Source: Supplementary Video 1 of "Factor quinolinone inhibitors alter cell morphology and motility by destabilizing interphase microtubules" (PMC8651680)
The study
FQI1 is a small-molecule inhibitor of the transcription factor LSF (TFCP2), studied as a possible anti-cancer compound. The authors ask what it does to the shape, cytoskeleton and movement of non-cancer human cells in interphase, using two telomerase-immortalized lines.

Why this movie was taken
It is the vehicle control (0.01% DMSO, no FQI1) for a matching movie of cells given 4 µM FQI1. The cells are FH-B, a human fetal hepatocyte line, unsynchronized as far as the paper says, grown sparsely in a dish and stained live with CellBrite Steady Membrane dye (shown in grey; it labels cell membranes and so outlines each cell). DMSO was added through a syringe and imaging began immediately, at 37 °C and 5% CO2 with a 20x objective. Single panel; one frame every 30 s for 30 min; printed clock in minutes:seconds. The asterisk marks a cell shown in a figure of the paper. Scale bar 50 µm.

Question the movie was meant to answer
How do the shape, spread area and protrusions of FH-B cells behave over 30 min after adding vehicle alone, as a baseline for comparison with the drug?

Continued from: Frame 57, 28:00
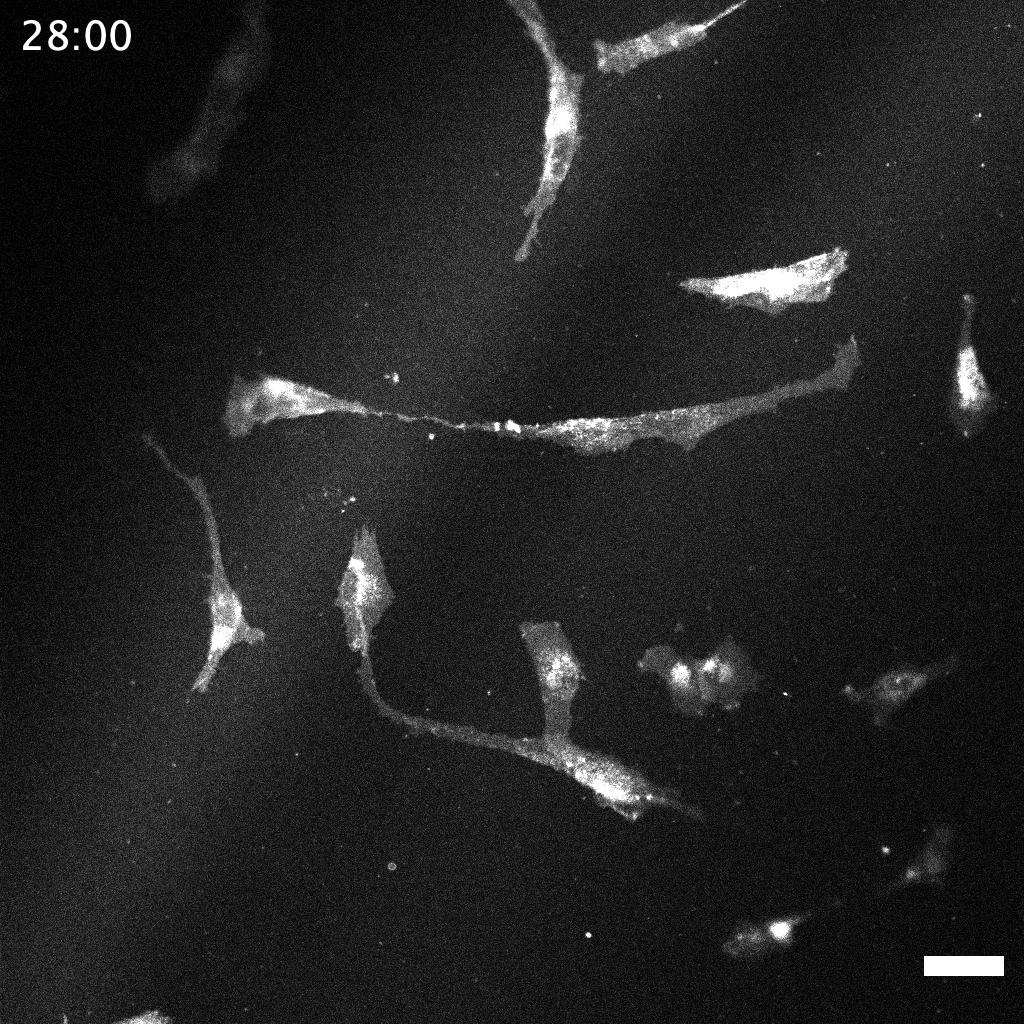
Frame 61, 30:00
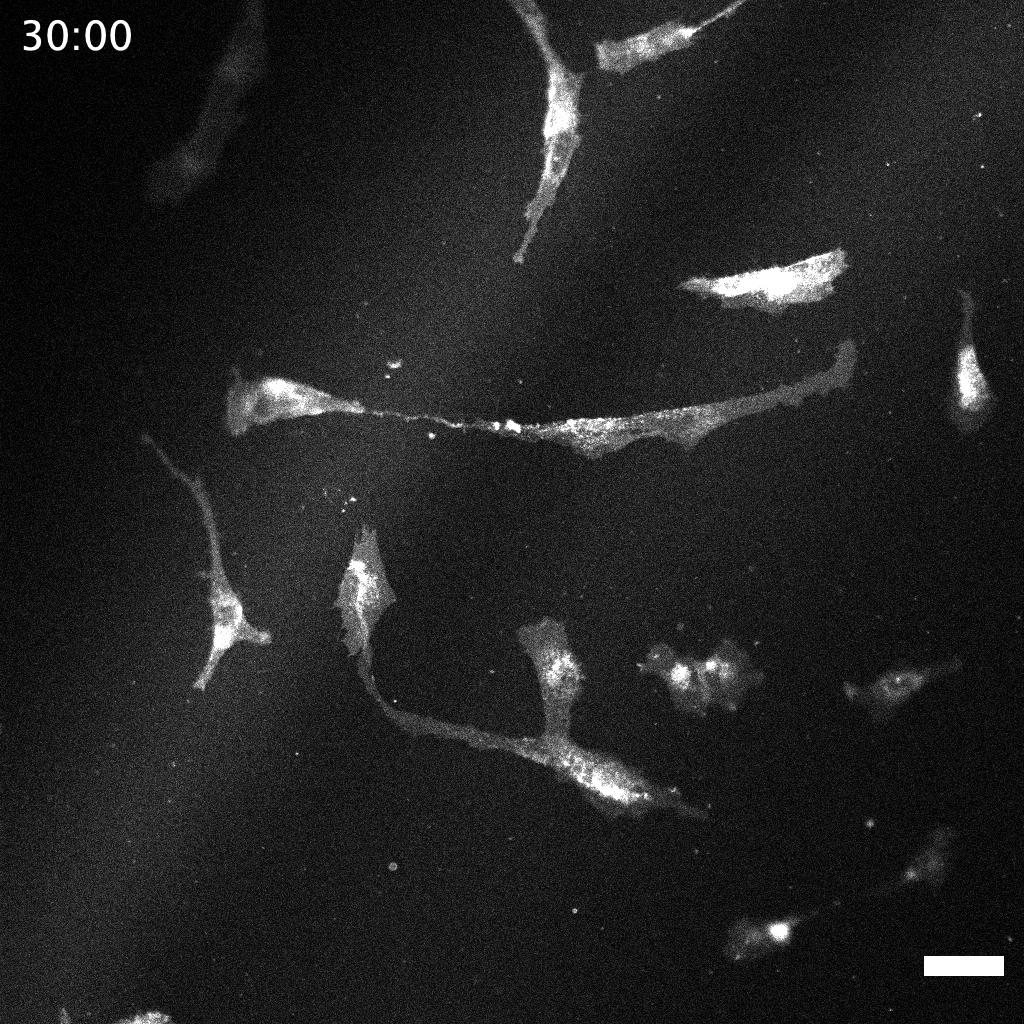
In the last two minutes the vehicle-treated cells rework their margins without losing their grip on the dish. The long central cell's spiky end smooths into a blunt hook that reaches about as far as before, probably as filopodium-like spikes are withdrawn or filled in by lamellipodial membrane. The attached cell's squared free edge bulges into a rounded, lobed one. The lower long cell loses a bright-rimmed side flap while keeping its rebuilt tapered process, so the recovery has lasted but not extended clearly. The compact cell's outline becomes more ragged.

The asterisked cell's side projection narrows to a knobbed end, and its long process neither advances nor withdraws.

Over 30 minutes, then, the FH-B baseline is asynchronous protrusion and retraction, including one large retraction, while the total outlined area of the cells stays within about 5% of its starting value: some cells, such as the compact one, gain area while others, such as the tailed one, lose it. A drug effect would have to appear as a shared, sustained shift across cells. The dumbbell pair's separation remains unproven.

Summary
Sparsely plated FH-B cells set their shape by balancing pushing at the edges, grip on the dish and contractile pull, generally through actin, integrin adhesions and actomyosin. CellBrite reports only the resulting membrane outline. Margins remodelled asynchronously throughout. Early changes (0:00–8:00) were mostly local: ruffling, spikes, flaps and small withdrawals. From about 8:00 to 9:30 the lower body of the dumbbell pair compacted and its bridge faded to a beaded thread, later interrupted, without a proven break. By 16:00 the compact cell had regrown a projection, and the asterisked cell was lengthening its long process, which gained roughly 37 µm by about 22:00 and then paused. In the lower long cell, membrane spread along a strand to a neighbour by about 12:00, thinned away, and advanced again from 16:00; its opposite end, narrowing since about 10:00, retracted roughly 60 µm, mostly between 22:30 and 23:00, and was partly rebuilt by 28:00–30:00. Most cells stayed elongated and attached, consistent with stable adhesions beneath labile edges, though force and adhesion were not imaged.

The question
Largely answered for this field. Protrusions and outlines change continually in vehicle, but not in step: the asterisked cell extends (0:00 versus 24:00), the lower long cell retracts and partly regrows (16:00, 24:00, 30:00), and the compact cell withdraws and re-extends projections (8:00, 16:00). No dish-wide rounding or collapse appears by 30:00. Total outlined area stays within about 5% of its starting value, with individual gains (compact cell, over a tenth) offset by losses (the small tailed cell, about a fifth); fading of dim margins limits the precision. The same outline measure falls by roughly 30–40% in the matched FQI1 movie, mostly within the first 14 minutes, so it would have caught a shared compaction here. Imaging began at addition, so there is no untreated period to isolate any effect of vehicle or injection. One field of about fifteen cells, with no replicate, remains a limited baseline.

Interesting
First, the lower long cell lost its far end while membrane was advancing at the other. Contact is a poor trigger: the same strand was already covered up to the neighbour at about 12:00 with no release, and at 22:30 a narrow neck still remained, opening only by 24:00, after the retraction. The far process had thinned for some 12 minutes first, so weakening adhesion or rising tension is likelier, and the release may have freed membrane for the other end. In fast-moving cells in 3D matrix, low membrane tension at the rear drives RhoA activation and retraction (PMC6863396); whether that holds here is a guess from one case. Compare many retractions using labelled adhesions, RhoA and membrane-tension reporters, then sever the strand with a laser.

Second, the asterisked cell's body narrowed and its side corner became a projection as its process lengthened, while its total outlined area hardly changed. Membrane and cytoplasm may be reallocated between body and process rather than added. The shape change is clear, the mechanism a guess; measure area and volume with a cytoplasmic dye, and perturb actin or microtubules separately.

Third, the thin, beaded strand between the long central cell and its neighbour lasted all 30 minutes. It could be a division remnant, a retraction fibre or a membrane nanotube, with its lasting beads as cargo or swellings; a bright spot on it at about 24:00 is only a free-floating particle drifting across. Persistence is certain, identity is not. Track from mitosis, stain midbody markers, actin and tubulin, and photobleach one cell's cytoplasmic label.

